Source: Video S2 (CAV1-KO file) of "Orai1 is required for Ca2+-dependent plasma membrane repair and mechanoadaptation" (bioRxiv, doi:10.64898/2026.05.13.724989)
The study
The authors work with human triple-negative breast cancer cells and ask how the caveolae-associated protein EHD2, the plasma membrane calcium channel Orai1 and the caveolar protein CAV1 relate to calcium entry, membrane repair and responses to mechanical force. They press on single living cells with an atomic force microscope cantilever while imaging them by confocal microscopy.

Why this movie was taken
It is one of a set comparing wild-type, EHD2-KO, Orai1-KO, CAV1-KO and mouse-EHD2-reconstituted EHD2-KO cells. Here an MDA-MB-231 cell lacking CAV1 expresses the cytoplasmic calcium sensor R-GECO1.2 (red, brighter when calcium rises). Per the methods, a pyramidal tip presses on one spot with up to 100 nN and is held for 20 s, at 37 °C. Single panel, 34 frames; the printed clock runs from -35 to 130 s, about 5 s per frame. Time zero is presumably the indentation, but this is not stated. The indentation site is not marked in the frames checked (first and last). Scale bar 5 µm.

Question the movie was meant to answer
Does the calcium signal in a cell without CAV1 change when the cell is pressed locally and, if so, when, where and by how much?

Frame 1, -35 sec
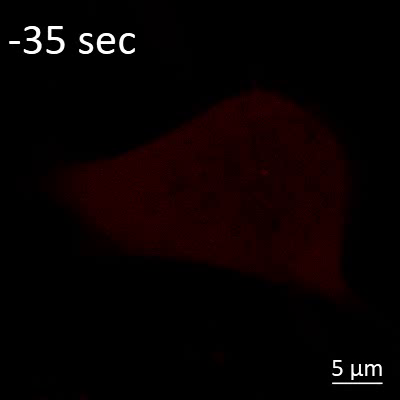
This breast cancer cell is at rest, keeping its cytosolic calcium low before the presumed indentation. Cells generally hold free cytosolic calcium near 100 nM against millimolar levels outside, using pumps in the plasma membrane and ER. Even a small conductance could therefore let calcium in quickly: a stretch-activated channel, Orai1 opened by STIM1 after ER store depletion, or a tear in the membrane. R-GECO1.2, whose fluorescence rises when it binds calcium, is faint and nearly even from the tapered end to the broad end, with no local hot spot that would suggest entry or release. Dimness alone cannot give a concentration, since it also depends on how much sensor the cell expresses, so this frame serves as the cell's own baseline.

The cell is spread and elongated, roughly 30 µm long, with smooth edges and no blebs, consistent with an intact, adherent cell. Without CAV1 it should lack caveolae, which in other cells flatten under tension and so buffer the membrane, and can also organise channels and repair proteins. The tip will test whether local force still triggers calcium entry without them. A rise beginning at one spot would favour local influx or rupture; a cell-wide rise could also reflect store release or rapid spread between frames.

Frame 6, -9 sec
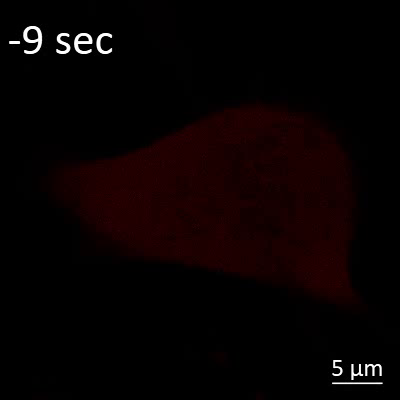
The unpressed cell keeps its cytosolic calcium at rest: over 26 s R-GECO1.2 stays uniformly faint, with no spreading wave, flash or lasting bright patch. Pump extrusion and ER uptake are therefore presumably balancing whatever leaks in. Losing CAV1 does not by itself produce visible spontaneous spikes in this cell over this short window, though small changes could hide in so dim a signal. A steady baseline means that a later jump could be tied more confidently to the tip.

The cell body does change shape slightly. The rounded margin of its broad end draws in by roughly 1.5 µm while the adjacent end margin and its corner move outward by about 1 µm, gradually, and the tapered end stays nearly fixed. This probably reflects slow actomyosin remodelling or edge movement in a motile cell, but a small focus change could contribute. It comes without a calcium rise, so nothing here indicates that force has been applied yet.

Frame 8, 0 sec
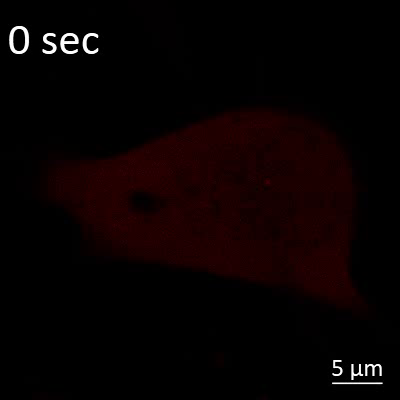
The cell is now almost certainly being pressed: within about 5 s, a hole roughly 3 µm long and 2 µm wide opens in its R-GECO1.2 signal, in the tapered half. It is absent at -4 s and appears at time zero, which fits the pyramidal tip pushing membrane and cortex down through the optical section and displacing sensor-filled cytoplasm. A vacuole could also exclude the sensor, but a similar small hole opens at time zero in the wild-type, EHD2-KO and Orai1-KO cells of this set, so the tip is the better reading. The nearby margin bulges out by nearly 1 µm and the tapered tip broadens, probably because displaced cytoplasm and cortical tension spread the load.

The cell has barely begun to raise its calcium, if at all. R-GECO1.2 is about 8% brighter within 4 µm of the dent and only about 2% brighter in the far half. This could be the first calcium entering there, but cytoplasm squeezed aside and thickening the neighbouring region could do the same. Deformation thus precedes any large calcium response, and this frame cannot tell whether the membrane is intact or freshly torn.

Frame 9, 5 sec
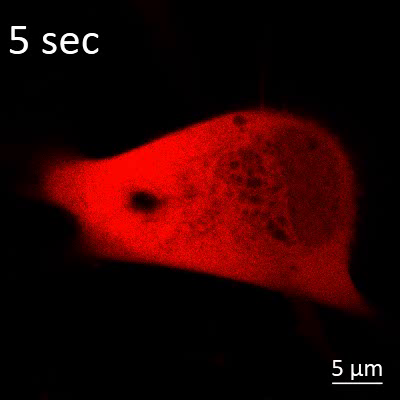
The pressed cell now floods its cytosol with calcium: within about 5 s of the dent appearing, R-GECO1.2 jumps at least several-fold, saturating around the tip and so hiding the true peak there. The rise is strongest around the dent and weaker toward the broad end. Because the resting signal was nearly even, this gradient favours entry near the tip, through stretch-gated channels or a small tear, with calcium then spreading by diffusion. ER release could amplify it, and the onset falls between frames. The outline stays intact and the dent keeps its size, consistent with a held tip, but a small tear remains possible. Losing CAV1 therefore does not abolish the response.

The brighter sensor also reveals a large, dimmer oval at the broad end, probably the nucleus, where calcium may lag or the sensor be scarcer. Dark, rounded compartments beside it are probably vesicles or other organelles excluding the sensor.

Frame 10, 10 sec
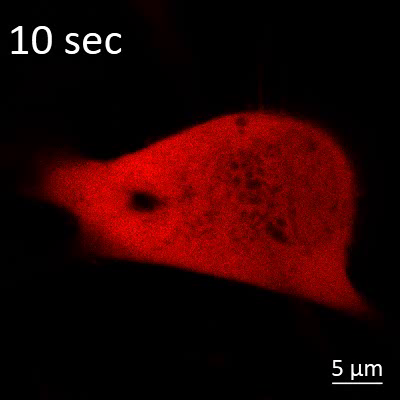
The pressed cell is already past its strongest local calcium load and is evening it out. Around the dent R-GECO1.2 falls from partly saturated to a clearly lower level, though still brighter than the broad end, so the true drop may be larger than it looks. The far broad end meanwhile is still brightening, by about a tenth in its cytoplasm, as expected if calcium is spreading there from the tip. The dent is unchanged, consistent with the tip still pressing, so sustained deformation alone does not keep calcium at its peak. Entry has probably slowed, through channel inactivation or a small tear resealing or being plugged by the tip, while calcium diffuses away, binds buffers and is pumped out or into stores. The frames cannot separate these.

The nucleus catches up: the dim oval brightens by about 40%, far more than the broad-end cytoplasm, until both stand about fourfold above rest. At 5 s it was about threefold above rest while cytoplasm still farther from the tip was already 3.7-fold, so distance alone does not explain its lag. A brief delay at the nuclear envelope or stronger buffering inside is a guess; in hippocampal neurons calcium crosses the envelope with no measurable delay (PMC1950097). Because the oval was already about 20% dimmer at rest, scarcer sensor or a thinner section explains what difference remains. The whole cell stays well above baseline, so recovery has only begun.

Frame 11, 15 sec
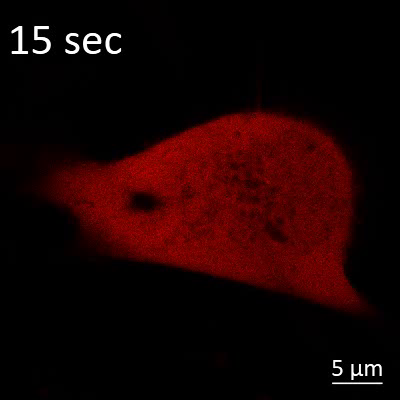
The pressed cell is now removing calcium from its cytosol faster than calcium enters, even though the tip is apparently still down. R-GECO1.2 falls across the whole cell, most around the dent and less at the broad end, so the gradient between them nearly flattens. Diffusion alone would have dimmed the tip region while brightening the broad end. Because both dim, net clearance is the better reading, probably by plasma membrane pumps, ER uptake and perhaps mitochondria. Sensor loss through a tear or bleaching could contribute, but neither is needed to explain the drop.

The dent keeps its place and roughly its size, matching the 20 s hold, with no new bright rim. Local entry has therefore weakened under sustained deformation, which argues against a large, open tear but not against a small one that has resealed or is plugged by the tip. The nucleus now almost blends with the cytoplasm, as expected if their calcium has equilibrated. The cell is still well above baseline.

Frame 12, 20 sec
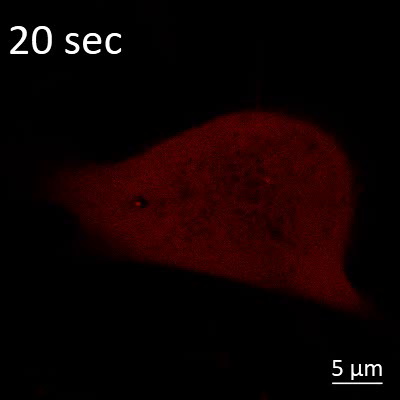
The pressed cell is probably being released now, and it keeps clearing calcium as the load comes off. The dent shrinks from about 3 µm to 1.5 µm within 5 s, at the expected end of the 20 s hold, so cytoplasm is probably flowing back as the cortex recoils. The dent has not fully closed, so the tip may be only partly withdrawn or the cortex slow to recover.

R-GECO1.2 drops by about 45% across the cell, by half near the dent and somewhat less at the broad end, which leaves the whole cell about twofold above rest with almost no gradient. Pumps and stores are therefore outpacing entry everywhere. Because the sensor binds calcium cooperatively, free calcium may have fallen less steeply than its signal. Unloading triggers no second wave, which argues against a large tear being unplugged.

A bright speck about 0.5 µm across appears inside the dent. It could be residual local calcium entry, trapped sensor or membrane, or light from the tip; one frame cannot tell.

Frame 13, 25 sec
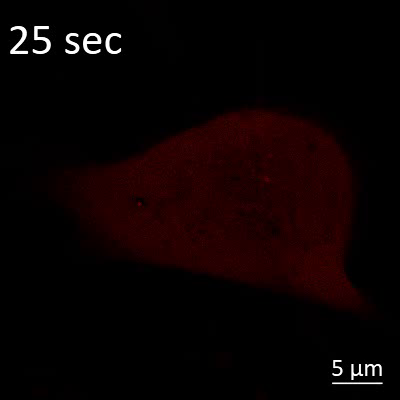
The cell keeps clearing the calcium pulse after the probable release, and no new entry shows. R-GECO1.2 falls by about a third within 5 s, from twofold to about 1.35-fold above its resting level, so roughly two-thirds of the remaining elevation is removed in one interval. Removal is cell-wide, probably by plasma membrane pumps and ER uptake. The original gradient has now reversed: the tapered half around the dent is only about 1.2-fold above rest, while much of the broad half is still about 1.4-fold above rest. The site that loaded first thus recovers first, perhaps because the broad half received calcium later, or because the thinner tapered half has more membrane, and so more pumps, for its volume. The corner of the broad end looks brightest, but it was brighter than its surroundings at rest too, so that contrast is not a separate calcium signal.

The dent narrows further, to about 1 µm, more slowly than in the previous interval, as though fast elastic recoil is giving way to slower cortical and cytoplasmic refilling. The speck inside it persists but dims with the cytosol and has no surrounding halo, which weakens the residual-entry reading and favours trapped sensor or membrane. Small specks in the broad half now stand out against the darker cytosol, probably sensor held in vesicles or lysosomes rather than local calcium release.

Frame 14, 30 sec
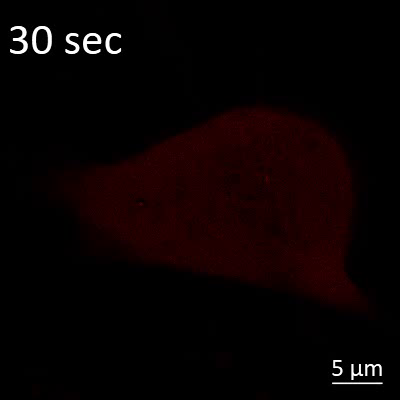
The cell is finishing its recovery from the calcium pulse. R-GECO1.2 dims by only about 15%, but because it is so close to rest this still removes about 60% of what elevation remained, much the same fraction as in each of the two previous intervals. Clearance therefore keeps pace with what is left: the signal decays roughly exponentially with a time constant near 5 s, as expected if pumps in the plasma membrane and ER remove calcium in proportion to its excess, although the uncalibrated sensor also shapes this curve. The cell now stands about 1.1-fold above rest, with the tapered half almost there and the broad half still slightly behind.

The dent is nearly closed, leaving a small dark notch about 1 µm across, so the cortex and cytoplasm have almost refilled the site. The speck there fades further, and no brightening spreads from it, so the cell shows no sign of continuing entry through an open wound. A small tear that has already resealed remains possible, as does a purely channel-driven pulse.

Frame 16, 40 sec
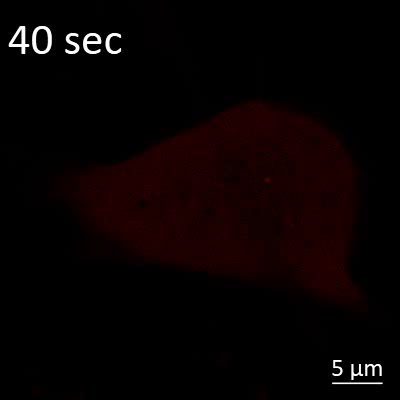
The cell is settling back to rest, and its calcium pulse is essentially over. R-GECO1.2 dims only slightly more over these 10 s and is close to its faint pre-press level. Pumps and stores have therefore probably brought extrusion and leak back into balance, with no second wave, although such a dim signal could hide a small residual elevation.

The speck at the press site is gone by 35 s and does not return, which further weakens the idea of continuing local entry. A dark spot of about 0.7 µm remains there, so refilling has slowed or stalled. It could be a lasting cortical dimple, or a small vesicle taken up at the site, perhaps during repair; the calcium sensor alone cannot tell. The bright speck in the broad half persists without a halo, as expected for sensor held in an organelle.

The broad end's margin moves outward by about 0.5 µm, gradually, probably from slow cortical relaxation or renewed edge movement, though a focus change could contribute.

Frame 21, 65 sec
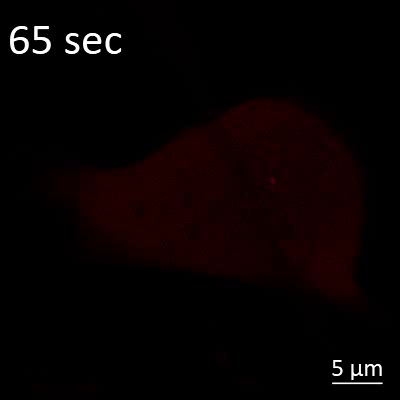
The cell does not raise its calcium again over another 25 s. R-GECO1.2 keeps drifting down, to about 10% below its level before pressing, with no second wave or flash. Sensor brightness had held steady before the press, so ongoing bleaching alone fits poorly. Pumps still activated after the pulse may be holding calcium slightly below rest, but loss or inactivation of some sensor, or the changing cell shape, could do the same. If the pulse partly emptied the ER, any store-operated entry through Orai1 is too weak to show in so dim a signal. An unsealed tear would probably have kept calcium raised, so the membrane is likely intact or already resealed.

The cell is slowly reshaping instead. The margin beside the press site draws in by about 0.7 µm and the tapered tip thins, while the broad end's margin advances by up to 1 µm. The dark spot at the press site is faint but can be followed, and it shifts about 0.7 µm in the direction of the indrawing margin, as if carried with the cortex or cytoplasm there. The bright organelle drifts about 0.6 µm toward the broad end, so the cytoplasm moves too. Actomyosin tension pulling in the tapered end is a likely cause, perhaps still influenced by the earlier pulse, though the cell also reshaped before pressing.

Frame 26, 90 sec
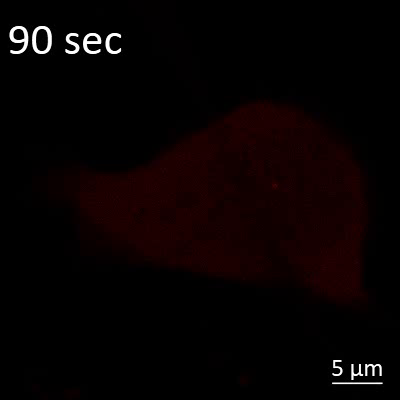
The cell keeps its cytosolic calcium low for another 25 s: R-GECO1.2 levels off about 15% below where it stood before pressing, with no second wave or local flash. In many cells, STIM1 takes tens of seconds to open Orai1 after ER depletion, so store-operated entry would have had time to begin. Either the pulse emptied the ER too little to trigger it or the resulting rise is below what this dim signal can show.

The dark spot at the press site stays about 1 µm across or less, in the same place, about 70 s after the probable release. A purely elastic dent would probably have relaxed by now, so a retained vesicle or a lasting cortical change seems somewhat likelier.

The broad end slowly fills the concave edge above its corner, advancing by roughly 0.7 µm, probably by continued edge spreading, while the margin beside the press site draws in by another 0.5 µm. The bright organelle shifts by about 0.4 µm, yet the dark spot and the tapered tip stay put, so these movements are local reshaping of the cell rather than drift of the whole cell or stage.

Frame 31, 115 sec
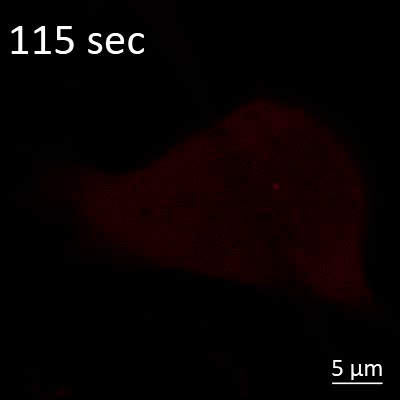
The cell stays at calcium rest for another 25 s: R-GECO1.2 remains faint and steady at about 15% below its starting level, with no second wave and no brightening at the press site. About 95 s after the probable release, the pulse therefore looks like a single, self-limited response, and the membrane is presumably sealed. Weak store-operated entry could still hide in so dim a signal.

The dark spot at the press site is intermittently hard to see but keeps its place: it lies about 0.3 µm nearer the cell body in the last frame only, no more than a spot this faint can appear to jump. It therefore gives no evidence of travelling as a vesicle would, and a lasting cortical dimple or a tethered vesicle both remain possible.

The broad end's corner keeps advancing by about 0.3 µm, probably through continued edge spreading. The tapered tip stays in place and the organelle moves only about 0.2 µm, so stage drift alone does not explain this movement.

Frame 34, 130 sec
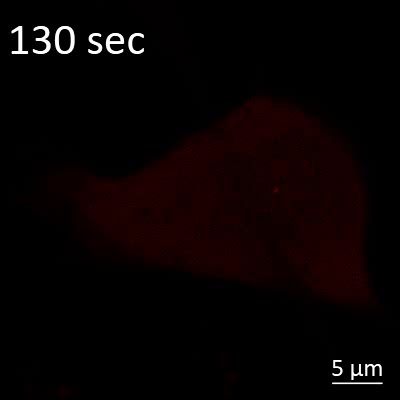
The cell ends the movie at calcium rest: R-GECO1.2 stays faint and steady for the last 15 s, with no second wave and no brightening at the press site. This cell without CAV1 therefore answered local force with one pulse, about fivefold across the cell and at least sevenfold around the dent, and nearly cleared by 30–40 s. Caveolae are thus probably not needed to trigger entry or recover from it, but one cell cannot show whether CAV1 changes the size or speed of the response. Channel opening and a brief, resealed tear both remain possible. In other work, CAV1-deficient fibroblasts reseal toxin wounds less well than wild-type cells (PMC7725609), so quick calcium recovery here would also fit little or no tearing.

The dark spot stays at the press site, within about 0.3 µm, so it still cannot be assigned to either a stationary vesicle or a lasting cortical change.

The concave margin beside the press site draws in by about 0.3 µm while the broad end's corner extends by about 0.4 µm, probably through ongoing actomyosin contraction and edge spreading at resting calcium.

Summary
This CAV1-KO cancer cell keeps cytosolic calcium low by balancing leak against pumping, and local force briefly overwhelms that balance. From -35 to -4 s, R-GECO1.2 stays faint and steady while the cell edges shift slightly. At 0 s a dent about 3 µm long opens in the tapered half, almost certainly the tip pressing in, with at most a slight brightening beside it. By 5 s the sensor jumps about fivefold across the cell and at least sevenfold around the dent, where part of it saturates, with a weaker signal toward the broad end and nucleus. This pattern favours entry near the tip, through channels or a small tear, possibly amplified by ER release. At 10 s the dent region dims while the broad end and nucleus still brighten; by 15 s the whole cell dims with the dent still held, so clearance, probably by pumps and stores, outpaces entry under load. The dent shrinks from 20 s, probably at release, with no second wave. From 15 to 30 s about 60% of the remaining elevation goes every 5 s, the tapered half recovering first. The sensor reaches its starting level by 35–40 s, then settles about 15% below it from about 75 s to the end, while the cell slowly reshapes and a small dark spot remains at the press site.

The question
Yes: in this cell, calcium rises after local pressing. The dent appears at 0 s, and the large rise follows by 5 s, strongest around the dent but reaching the whole cell. The sensor rises about fivefold on average; saturation near the dent hides the true peak, and the sensor is not calibrated. The dent region is falling by 10 s and the cell is near baseline by 30–40 s. The -4, 0, 5, 10 and 30–40 s frames show this. The movie answers when and where clearly at 5 s resolution, but how much only partly. It cannot identify the calcium source. The wild-type, EHD2-KO and Orai1-KO cells of this set also show a dent at 0 s and a transient rise, but the wild-type cell is sampled only every 20 s, so these single cells cannot show whether losing CAV1 alters the size or speed of the response.

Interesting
1. The cell starts clearing calcium while the dent is still held (10–15 s), so entry probably depends on the onset of force, or a tear reseals or is plugged. I am fairly sure of the decline, not its cause. Varying hold time and loading rate, with a membrane-impermeant dye, calcium-free medium or channel blockers, could separate these.

2. The presumed nucleus lags: at 5 s it is about threefold above its own rest while cytoplasm farther from the tip is 3.7-fold, and by 10 s both are about fourfold. The EHD2-KO cell shows a similar lag. I am moderately sure of the lag but not its cause, since calcium crosses the envelope of hippocampal neurons without measurable delay (PMC1950097) and the sensor may differ between compartments. Faster imaging with a nucleus-targeted calcium sensor and a DNA dye would test it.

3. A dark spot about 1 µm across or less remains at the press site to 130 s, moving with the nearby margin by about 0.7 µm between 40 and 65 s and then holding its place. It could be a vesicle taken up during repair or a lasting cortical dimple. I am unsure, because it is faint and intermittently hard to see. Membrane and actin markers with z-stacks, plus an extracellular fluid-phase tracer, could distinguish them.

4. After the pulse the sensor settles about 15% below its previously flat level. The wild-type and Orai1-KO cells also end below their start. Pumps left active after the pulse, or loss or bleaching of the sensor, could explain it; I am unsure which. A ratiometric calcium sensor would tell them apart.

